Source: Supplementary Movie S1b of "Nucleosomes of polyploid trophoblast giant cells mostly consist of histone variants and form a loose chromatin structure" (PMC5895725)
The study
The authors differentiate cultured mouse trophoblast stem cells (TSCs) towards trophoblast giant cells, a placental cell type, and examine which histones the cells use and how their chromatin is organised along the way.

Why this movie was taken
To follow chromatin in single living cells during differentiation. The cells are a TSC line stably expressing the core histone H4 fused to GFP (green), which labels chromatin in the nuclei. Differentiation was induced by withdrawing FGF4 and heparin; no other treatment is described. Single-channel confocal imaging, 100x objective, one panel. Imaging began two days after induction and ran for 96 h (days 2 to 6 of differentiation), with images acquired every 30 min. The file has only 98 frames, fewer than that interval would give over 96 h, so the time per frame is uncertain (about 1 h if the file spans the whole period). No clock or scale bar is visible in the frames checked. The legend covers movies S1a and S1b together and does not say how they differ.

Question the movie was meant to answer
How do the nuclei and the distribution of H4-GFP within them behave over time as TSCs differentiate?

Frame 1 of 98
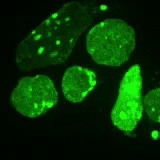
These mouse trophoblast stem cells are two days into differentiation, and their nuclei already differ in how they package chromatin. FGF4, with heparin as cofactor, normally keeps such cells proliferating. In other studies, its withdrawal lets many cells block mitosis but keep replicating DNA, so giant cells become polyploid within one enlarging nucleus. H4-GFP joins nucleosomes, so within a nucleus its brightness mainly reports chromatin density; between nuclei it also depends on transgene expression. The movie asks whether that chromatin compacts, disperses or reorganises as nuclei mature.

No condensed mitotic chromosomes are evident, so the nuclei look to be in interphase. The large elongated nucleus holds discrete dense foci in a faint nucleoplasm, probably chromocentres, the clustered pericentromeric heterochromatin typical of mouse cells. The rounder nuclei instead spread H4-GFP finely throughout, with few foci, while the smallest of them gathers dense chromatin in a crescent against one side of its envelope. The brightest nucleus carries several large dense patches, though its near-saturated signal hides finer structure and may partly reflect high expression. Small compact bodies lying apart from the nuclei could be fragments of dead cells. Size alone cannot establish which cells are becoming giant cells, since ploidy is not measured.

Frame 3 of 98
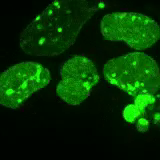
One cell has probably died: where the brightest nucleus lay, there are now smooth, compact, intensely H4-GFP-dense globules, as expected when an apoptotic nucleus condenses and breaks up. The break-up itself falls between frames, so globules from another cell drifting in remain possible. Its high signal may therefore have partly reflected chromatin already condensing, not just strong expression.

The surviving nuclei stay in interphase but deform markedly, probably as cells move and the cytoskeleton pulls or presses on their envelopes. The small nucleus becomes two-lobed, although two overlapping nuclei could look similar; no condensed chromosomes indicate division. Its dense chromatin still gathers on the same side, now as separate clumps, and its persistence argues against the crescent being apoptotic margination. A nucleus beside the globules, probably the one formerly at the field's edge, shows many foci near its envelope. The large elongated nucleus keeps a recognisable pattern of foci, suggesting its probable chromocentres are stable; missing ones may have left the optical section.

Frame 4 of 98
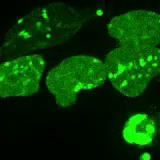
The dying cell's chromatin stays condensed but changes arrangement: the separate globules of H4-GFP give way to one rounded body, with a thick, dense crescent around a dim core and a smaller globule apart from it. The fragments have probably been drawn together or turned within a shrunken corpse, though a second dead cell drifting in could look the same. The corpse now lies clear of the nucleus it touched.

The small nucleus now has one continuous outline, a large body with a narrower lobe, which favours a single deformed nucleus over the two overlapping nuclei considered earlier. Its dense clumps sit along the indented side, so this heterochromatin keeps its place as the envelope bends.

Elsewhere the foci shift: those near the envelope of the lower right-hand nucleus now form a band across it, and the left-hand nucleus shows smaller, scattered foci. Nuclear rotation or a changed optical section probably explains this better than rapid chromatin remodelling. No nucleus shows mitotic chromosomes.

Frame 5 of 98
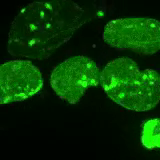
The nuclei keep changing shape while much of their dense chromatin keeps its arrangement, which fits mechanical deformation of interphase nuclei better than wholesale chromatin remodelling. The large pale nucleus becomes broader and shifts, yet five of its probable chromocentres keep nearly the same relative layout; a sixth has probably entered the optical section. The small nucleus partly draws in its narrow lobe to a blunt point, so the bulge looks reversible, and its clumps stay clustered beside the indentation.

The two right-hand nuclei, which touched or overlapped, now have a clear gap between them, probably because their cells moved. The lower one gains a notch but keeps its large clump on the same side. In the left-hand nucleus, dense chromatin now lines one stretch of the envelope; rotation or a new focal plane could explain this as readily as relocation.

The corpse drifts partly out of the field, still with a condensed crescent around a dim core, showing no sign of further break-up. No nucleus shows mitotic chromosomes.

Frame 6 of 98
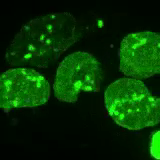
Heterochromatin in two nuclei now appears arranged around internal territories. In the lower right nucleus, clumps extend from one envelope across the interior and, with smaller foci opposite, partly enclose a dimmer zone. The small nucleus likewise has clumps bordering a dim patch beside its indentation. These chromatin-poor regions are probably nucleoli, around which mouse chromocentres often cluster, but no nucleolar marker confirms it. Similar clumps were present before, so a shifted optical section may simply reveal the arrangement better.

The large pale nucleus narrows, yet its main foci keep their relative order, strengthening the case for stable chromocentres in a deforming nucleus. The small nucleus's tapered lobe becomes broad and blunt and its indentation sharper, so its envelope is still being reshaped. The left nucleus loses its dense rim and shows separate clumps elsewhere, favouring rotation or a new focal plane over lasting attachment.

The two right-hand nuclei nearly touch again, although shared drift hides how far each cell moved. Still no mitotic chromosomes.

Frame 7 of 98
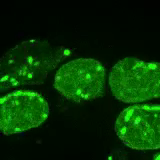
The small nucleus has lost its indentation, and its heterochromatin has opened out with it. The envelope is now an oval, and the clumps that bordered the indentation are replaced by well-separated foci near the envelope and in the interior. Release of an external force could restore the shape, but so wide a scatter in one interval probably also needs rotation or a new optical section. This cell has moved past its neighbours, ending up level with the upper right nucleus. It has stayed near the centre throughout, so the view seems to follow it, and the neighbours' common shift mostly mirrors its own movement.

In the left nucleus, dense chromatin again lines a long stretch of envelope, and the lower right nucleus shows a similar strip. Lamina-attached heterochromatin would look like this; my earlier contrast between rotation and attachment was too strong, since rotation can hide an attached rim.

The lower right nucleus no longer shows clumps enclosing a dim zone, which weakens the nucleolus reading. A compact dense body, probably a dead-cell fragment, now abuts the pale nucleus. Still no mitotic chromosomes.

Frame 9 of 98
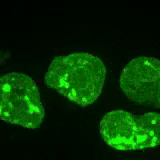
The small nucleus has been growing steadily: since frame 1 its sectional area and its total H4-GFP signal have both more than doubled, as expected of a cell that has replicated its DNA and is nearing mitosis, although flattening would also enlarge its section. It also indents again, and its heterochromatin is back at the indentation, so the two are repeatedly associated. A deep cleft lined with dense clumps forms first, then opens into a flattened side that still carries them. A fold anchoring lamina-bound chromatin, or cytoskeletal pressure there, could explain this.

The lower right nucleus seems to change most, after showing only two clear foci. A round body now adjoins a second chromatin-filled lobe, with massive dense clumps along the lower side of both. It may be one folded nucleus or two overlapping ones; overlying dead-cell chromatin is also possible. Neither lobe resembles a mitotic figure.

In the left nucleus, the rim shifts around the envelope before giving way to inner clumps, which supports rotation. The pale nucleus almost leaves the field. The dense body stayed at its tapered tip as it moved, so it may be a chromocentre rather than the dead-cell fragment I suggested.

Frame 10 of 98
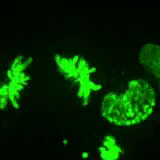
At least two cells have entered mitosis, so FGF4 withdrawal has not yet stopped all division here. In place of the left nucleus and the small nucleus are dense, irregular plates bristling with chromosome arms, with no surrounding nucleoplasm. In mitosis, condensin compacts chromosomes and envelope breakdown lets spindle microtubules gather them; the projecting arms suggest prometaphase or early metaphase. The central plate is bent, perhaps from incomplete alignment, and nothing shows whether either cell will divide normally. It is probably the small nucleus, which had stayed central and had doubled in size and H4-GFP content just before. The left nucleus had reached a similar brightness, so near-simultaneous entry could reflect a shared cell-cycle history.

The lower right nucleus, if the same one, is now kidney-shaped within one outline, favouring a single folded nucleus over two overlapping ones. Its large clumps give way to coarse strands and a beaded rim, possibly prophase condensation along the still-intact envelope. The knobbly mass below could be another mitotic cell or a corpse. The upper right nucleus stays diffuse, in interphase.

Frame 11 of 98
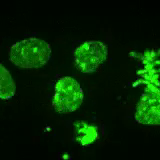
Both mitotic cells have probably divided and left mitosis. The two plates are gone, and four smooth-edged interphase nuclei lie in that part of the field. They form a paler pair on the left and a brighter, more closely spaced central pair, as sister nuclei sharing one cell's H4-GFP level might. Two nuclei per plate favours chromosome segregation over slippage into a single polyploid nucleus. Anaphase fell between frames, however, so parentage is inferred, and without a membrane marker cytokinesis is unknown. Foci are already distinct in the central pair, consistent with chromocentres regrouping as chromosomes decondense and envelopes reform.

On the right, another cell has a plate with long projecting arms, so mitotic entry continues. It could be the kidney-shaped nucleus, supporting the prophase reading. The interphase nucleus beneath appears to overlap it, which makes identities uncertain.

The lower mass remains dense, now solid on one side and frayed on the other. Failure to decondense fits a corpse or a delayed mitosis.

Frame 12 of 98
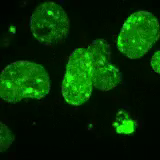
No cell in view is now in mitosis, but this does not show that the third plate divided. The dense mass and a nearby fragment have shifted together by roughly a nucleus's width or more, and the same shift would carry that cell out of the field. Such jumps also weaken my pairing of four nuclei as daughters of the two earlier plates. Several nuclei look larger than those four. Post-mitotic re-expansion would enlarge a nucleus, but the bright central one also carries well over one and a half times the total H4-GFP of the brightest nucleus just before. A new daughter should not gain that much histone in one interval, so a different cell has probably taken the centre, unless more of its chromatin has come into the optical section.

The kidney-shaped nucleus on the left carries dense H4-GFP clumps along its indentation, so the link seen in the small nucleus may be more general. Chromatin-poor patches here and in the upper left nucleus are again probably nucleoli. A bright elongated nucleus overlaps a paler pair of lobes, which could be two cells or one folded nucleus.

The dense mass keeps its solid clump and now shows a hollow, ragged part without chromosome arms, favouring a corpse over delayed mitosis.

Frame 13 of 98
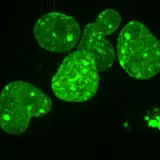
The nuclei are reshaping in interphase, with no mitotic chromosomes in view. The kidney-shaped nucleus on the left folds more deeply, its shallow indentation becoming a sharp cleft between two lobes, as cytoskeletal pressure might produce. Dense H4-GFP still lines the cleft's tip, but its largest, rounded focus lies well away, so only part of the probable heterochromatin follows the fold. The nucleus previously below it is gone and could be overlapping as the second lobe, though no internal boundary shows.

The bright central nucleus broadens, and its chromatin forms a coarser mesh. Flattening or rotation could explain both; early condensation before mitosis is possible, but no chromosome threads are resolved. The paler nucleus behind it looks more like one folded nucleus, and a small round nucleus now overlaps its upper end.

The corpse and its fragment moved together past nuclei that largely kept their arrangement. Their previous shift was therefore weak evidence that the whole field had jumped and carried the third mitotic cell out.

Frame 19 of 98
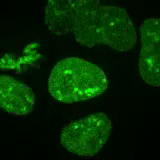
Division continues, and one cell has probably completed it within this interval. The nucleus below the brightest one changes abruptly in frame 18 from smooth chromatin with a few foci to coarse strands and a beaded rim, as in prophase. In frame 19 it is gone, and two smaller, similarly textured interphase nuclei flank its place. Their combined H4-GFP signal matches the prophase nucleus almost exactly, although one is partly cut by the field's edge, so they are probably its daughters; anaphase fell between frames. At the left edge a different cell's chromosomes then form a dense, irregular plate with projecting arms, suggesting prometaphase or early metaphase with incomplete alignment.

The brightest nucleus took the opposite course. Its coarse mesh lasted a few frames, then gave way to a smoother nucleoplasm with discrete foci, and it remained in interphase. This weakens my suggestion of early condensation before mitosis. Changing replication state or a shifted optical section could explain it. Its dense clumps now lie mainly along the lower side and beside a dim patch, probably a nucleolus; nuclear rotation could account for their move from the upper side.

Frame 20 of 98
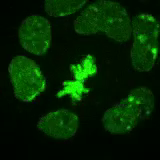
The brightest cell has probably entered mitosis. Where its smooth interphase nucleus lay, fully condensed chromosomes now form an intensely H4-GFP-dense, two-part mass with no nucleoplasm around it. Position and high signal favour this identity, although the plate from the left edge could have moved in. Prophase and envelope breakdown fall between frames, plausible if the interval is 30–60 min. Thick arms point in many directions rather than trailing between two separating sets, so this looks like prometaphase or a bent, poorly aligned metaphase rather than anaphase. My last note read its smooth nucleoplasm as evidence against approaching mitosis; that inference was wrong if this is the same cell.

The earlier plate is gone, and two interphase nuclei now occupy that side. They might be its daughters, but their unequal brightness, and the likelihood that the brighter one is the nucleus formerly below the plate, make this weak evidence of division. That brighter nucleus lines one stretch of envelope with dense, probably lamina-associated chromatin.

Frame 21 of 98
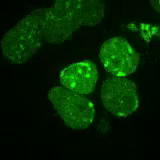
The brightest mitotic cell has probably divided, though its anaphase went unseen. Its condensed chromosomes are gone, and two adjacent bright interphase nuclei now lie there. Each has a little over half the sectional area of the nucleus before mitosis, and they carry nearly equal H4-GFP signals that together match it, as sisters inheriting one cell's labelled histone should. Envelopes are already smooth and foci distinct, so decondensation and nuclear reassembly take no more than one frame interval. Nearly every nucleus has changed position, so a cell that moved in cannot be excluded, but such a match would then be a coincidence.

Both bright nuclei carry dense chromatin along the envelope and in the interior. In the right-hand one, foci partly surround a dim patch, probably a nucleolus.

Beyond this pair, at the field's edge, lies a knobbly ribbon of condensed chromatin with short projections and a separate fragment. It is about as bright as the plate seen two frames ago, so it may be another cell in prometaphase lying partly out of view; a corpse remains possible.

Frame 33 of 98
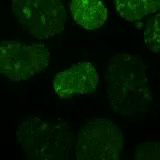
The brightest of the central cells grows through interphase and has probably just divided again. Its nucleus nearly doubles in sectional area between frames 21 and 32, and H4-GFP-dense chromocentres surround a dim patch, probably a nucleolus, before the nucleus bends into a kidney shape. In frame 33 it abruptly appears smaller, smoother, with few foci and a dense strip along one edge, and its total H4-GFP signal has fallen by about half. A similarly bright, small nucleus above, cut by the field's edge, carries a matching amount and is probably its sister. Mitosis itself fell between frames, so a cell moving in remains possible.

Other cells entered mitosis too: a ragged mass of short, condensed chromosome segments in frame 27 suggests prometaphase, and condensed chromosomes lie at the right edge in frame 32. Neither outcome was seen.

Several neighbours are now broad and pale, with few foci. Chromatin spread through larger nuclei fits early giant-cell differentiation, but flattening, bleaching or low expression could produce it without polyploidy.

One nucleus staying central while its neighbours shift suggests the view follows a cell, so I probably overread some earlier shifts as neighbour movement.

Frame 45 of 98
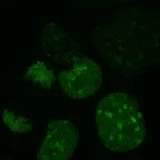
The central cell divides, and this time both daughters are in view. Since frame 33 its nucleus has roughly doubled in sectional area and gained about 70% in total H4-GFP, as expected of a cell replicating its DNA. In frame 43 its chromatin is condensed into thick strands around a hollow interior, as in late prophase, when chromosomes still line the envelope. One frame later two small, similar interphase nuclei lie there, each with about half that signal; one stays central.

The two ragged chromosome sets lying roughly parallel in frame 45, separated across their broad faces, are therefore another cell's late anaphase, the first segregation seen directly. They replace the pale nucleus left of the central daughter, and together carry a similar signal.

Condensed or threadlike chromosomes in other cells at frames 34, 35, 37 and 42 show that cycling persists. The central lineage's probable divisions recur every 10–13 frames. A bright neighbour, probably its sister from the division before, grows in parallel to a similar H4-GFP content yet has not divided by frame 45, so it may be leaving the mitotic cycle; its ploidy is unknown. The broad, pale neighbours may be differentiating too.

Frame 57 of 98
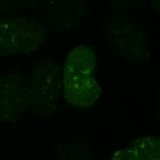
The central cell stays in interphase, and its nucleus turns as a unit, cleft and heterochromatin together. The cleft first faces the separating anaphase pair's side, then swings clockwise through about 125 degrees to the opposite side, most of it after frame 49. The H4-GFP-dense foci, probably chromocentres, stay clustered at or near it. Cytoskeletal forces probably rotate the nucleus, or the whole cell turns; a fixed external object pressing on the envelope would fit less well. This strengthens the view that a lasting fold organises nearby chromatin, although lamina anchoring remains a guess. By the end, foci span the narrowed waist between two smooth lobes.

The 10–13-frame rhythm I suggested would make mitosis due about now. Yet after an early post-mitotic expansion this nucleus stops growing, its total H4-GFP stays flat and it shows no condensation, so the cycle may be lengthening. Its sister also stays in interphase until it leaves the view around frame 53.

Only interphase nuclei follow the anaphase pair, but its daughters cannot be identified. The large undivided neighbour briefly shows dim patches edged by foci, probably nucleoli, then separates from the central cell and leaves most of the view.

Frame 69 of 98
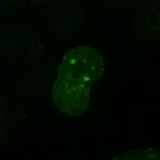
The central cell has now gone well past the 10–13-frame rhythm without dividing, and is probably cycling more slowly or entering endoreplication. Its nucleus keeps its cleft and main foci while growing again: from about frame 61 its sectional area and total H4-GFP both rise by roughly 40%, with no chromosome condensation. That fits DNA synthesis with new nucleosomes, but a changed optical section could contribute and ploidy is unknown.

The nucleus turns about 50 degrees further by frame 60, swings partly back, then settles with its cleft still facing broadly the same side, and a shallow opposing indentation now gives it a waist. Heterochromatin is redistributed around these landmarks. One compact, H4-GFP-dense focus stays at the cleft, while the smaller foci beside it become fainter and more scattered. Another focus appears midway in the far lobe and then persists, perhaps a chromocentre formed by fusion or one brought into the optical section. The cleft therefore organises only part of this chromatin. A persistent dim patch between foci in that lobe is probably a nucleolus.

Condensed bodies appear beside the central cell at frame 58, probably fragments of a dead cell. Most neighbours are too faint to read; part of the large undivided nucleus remains at the field's edge.

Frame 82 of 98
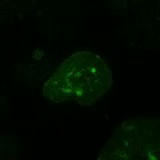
The central nucleus turns again, so the arrest I described was only a pause. It swings by about 75 degrees early in this interval, then largely holds its orientation. The cleft and the two brightest H4-GFP-dense foci turn together, which fits rotation of the whole nucleus, or of the cell, rather than chromatin remodelling.

Chromatin also changes within that frame. The far lobe broadens, the opposing indentation is lost and the near lobe tapers. A second probable chromocentre sharpens across the cleft from the first, and strands and small foci later partly ring the dim patch. The fraction of the section that is markedly dense roughly doubles, from about 7% to 14%, so this nucleus is gathering more visible heterochromatin rather than loosening it, although a shifted section could contribute. The ring strengthens the dim patch's reading as a nucleolus with perinucleolar heterochromatin.

Nuclear size and total H4-GFP level off, and no condensation is visible, so the lengthening gap since the last mitosis further favours slow cycling or endoreplication. The large nucleus that had stayed at the field's edge returns alongside. It is now paler than the central one, with scattered foci, and was not seen to divide. It is a good giant-cell candidate, but its ploidy is unmeasured.

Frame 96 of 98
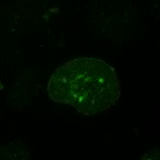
The central nucleus ends the movie still in interphase, its heterochromatin largely fixed in place while its envelope keeps reshaping. The narrow near lobe shrinks to a blunt corner, then broadens until the nucleus is bean-shaped and modestly larger in section, about twice its area just after the last division. Through this the two brightest H4-GFP-dense foci, probably chromocentres, keep nearly the same separation and turn together by only about 15 degrees. The smaller foci still arc around the dim patch, which supports a nucleolus with stable perinucleolar heterochromatin.

The cleft almost flattens midway, yet its clump neither scatters nor moves away. My idea that the fold organises this chromatin is therefore weaker; nucleolar association could hold the clump there just as well.

No condensation has been visible in this nucleus for roughly 50 frames, several times the earlier inferred cycle. Its total H4-GFP has risen only about one and a half times since that division, which one slow round of replication could supply. Endoreplication, arrest after replication or slow cycling are all plausible, but without DNA measurement none is shown. The giant-cell candidate leaves most of the view, so its chromatin cannot be followed.

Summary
FGF4 withdrawal pushes trophoblast stem cells towards giant cells, which in other studies replicate DNA without dividing because p57 inhibits CDK1 [PMC2697143]. Here the switch was neither immediate nor uniform. The view follows one central nucleus. Two frames repeat their predecessors, leaving 96 distinct images, so times assume about 1 h per frame.

During the first two days, nuclei deformed as cells moved, one cell probably died, and mitoses recurred (frames 10, 11, 18–20, 27, 32, 34, 35, 37, 42, 43 and 45). The central nucleus repeatedly grew, then was replaced by nuclei with about half its area and H4-GFP (frames 11, 21, 33 and 44). Both daughters were fully in view at frames 21 and 44. Identity is uncertain between frames 11 and 12. Chromosome segregation was seen directly only at frame 45, in a neighbour.

After frame 45 no mitosis was seen. The central daughter showed no condensation for roughly 50 frames, against 10–13 frames per cycle before. Its nucleus grew mainly during frames 61–69 and doubled in area by the end, while total H4-GFP rose about one and a half times. Its main foci, probably chromocentres, stayed around a dim patch that is probably a nucleolus.

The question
The movie answers partly. Early nuclei varied: some spread H4-GFP finely, some had dense foci or rims (frames 1 and 7), and dividing cells condensed it into chromosomes. Later the central nucleus stayed in interphase and enlarged, and its dense chromatin became more prominent, from about 7% of the section at frames 57–69 to about 14% at frame 82.

The movie does not show that differentiation loosened chromatin. A pale nucleus with sparse foci was already present in frame 1. The central nucleus dimmed mostly before frame 49, while divisions continued, and changed little afterwards; bleaching, dilution or lower expression could contribute. One nucleus dominates the late record, and neither ploidy nor giant-cell identity was measured. In the companion movie another followed nucleus also stopped dividing and enlarged more than threefold.

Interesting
1. One sister may stop dividing before the other. A nucleus that is probably the central cell's sister from frame 33 reached a similar H4-GFP content, yet was not seen to divide when the central cell did at frame 43, and became larger and paler. This might mark entry into endoreplication. Confidence in the long interphases is fairly high; in kinship, moderate; in endoreplication, low. A FUCCI reporter with PCNA, EdU labelling and final DNA measurement would test it.

2. The central nucleus turns in episodes, about 125 degrees over frames 45–57, 50 more by frame 60, and about 75 during 69–82. Cytoskeletal motors may drive this. I am confident that cleft and foci turn together, but not whether the nucleus turns inside the cell. Labelling membrane and centrosomes, then inhibiting dynein or disrupting actin–nucleus linkage, would separate these.

3. Dense clumps often sit at clefts in several nuclei (frames 9, 12 and 57), yet the central nucleus kept its clump as its cleft nearly flattened (frames 82–96). Nucleolar association might hold chromocentres more durably than envelope shape. Confidence is moderate for the pattern, low for the mechanism. Three-dimensional imaging with lamin, nucleolar and major-satellite markers, plus nucleolar or lamina disruption, would test it.

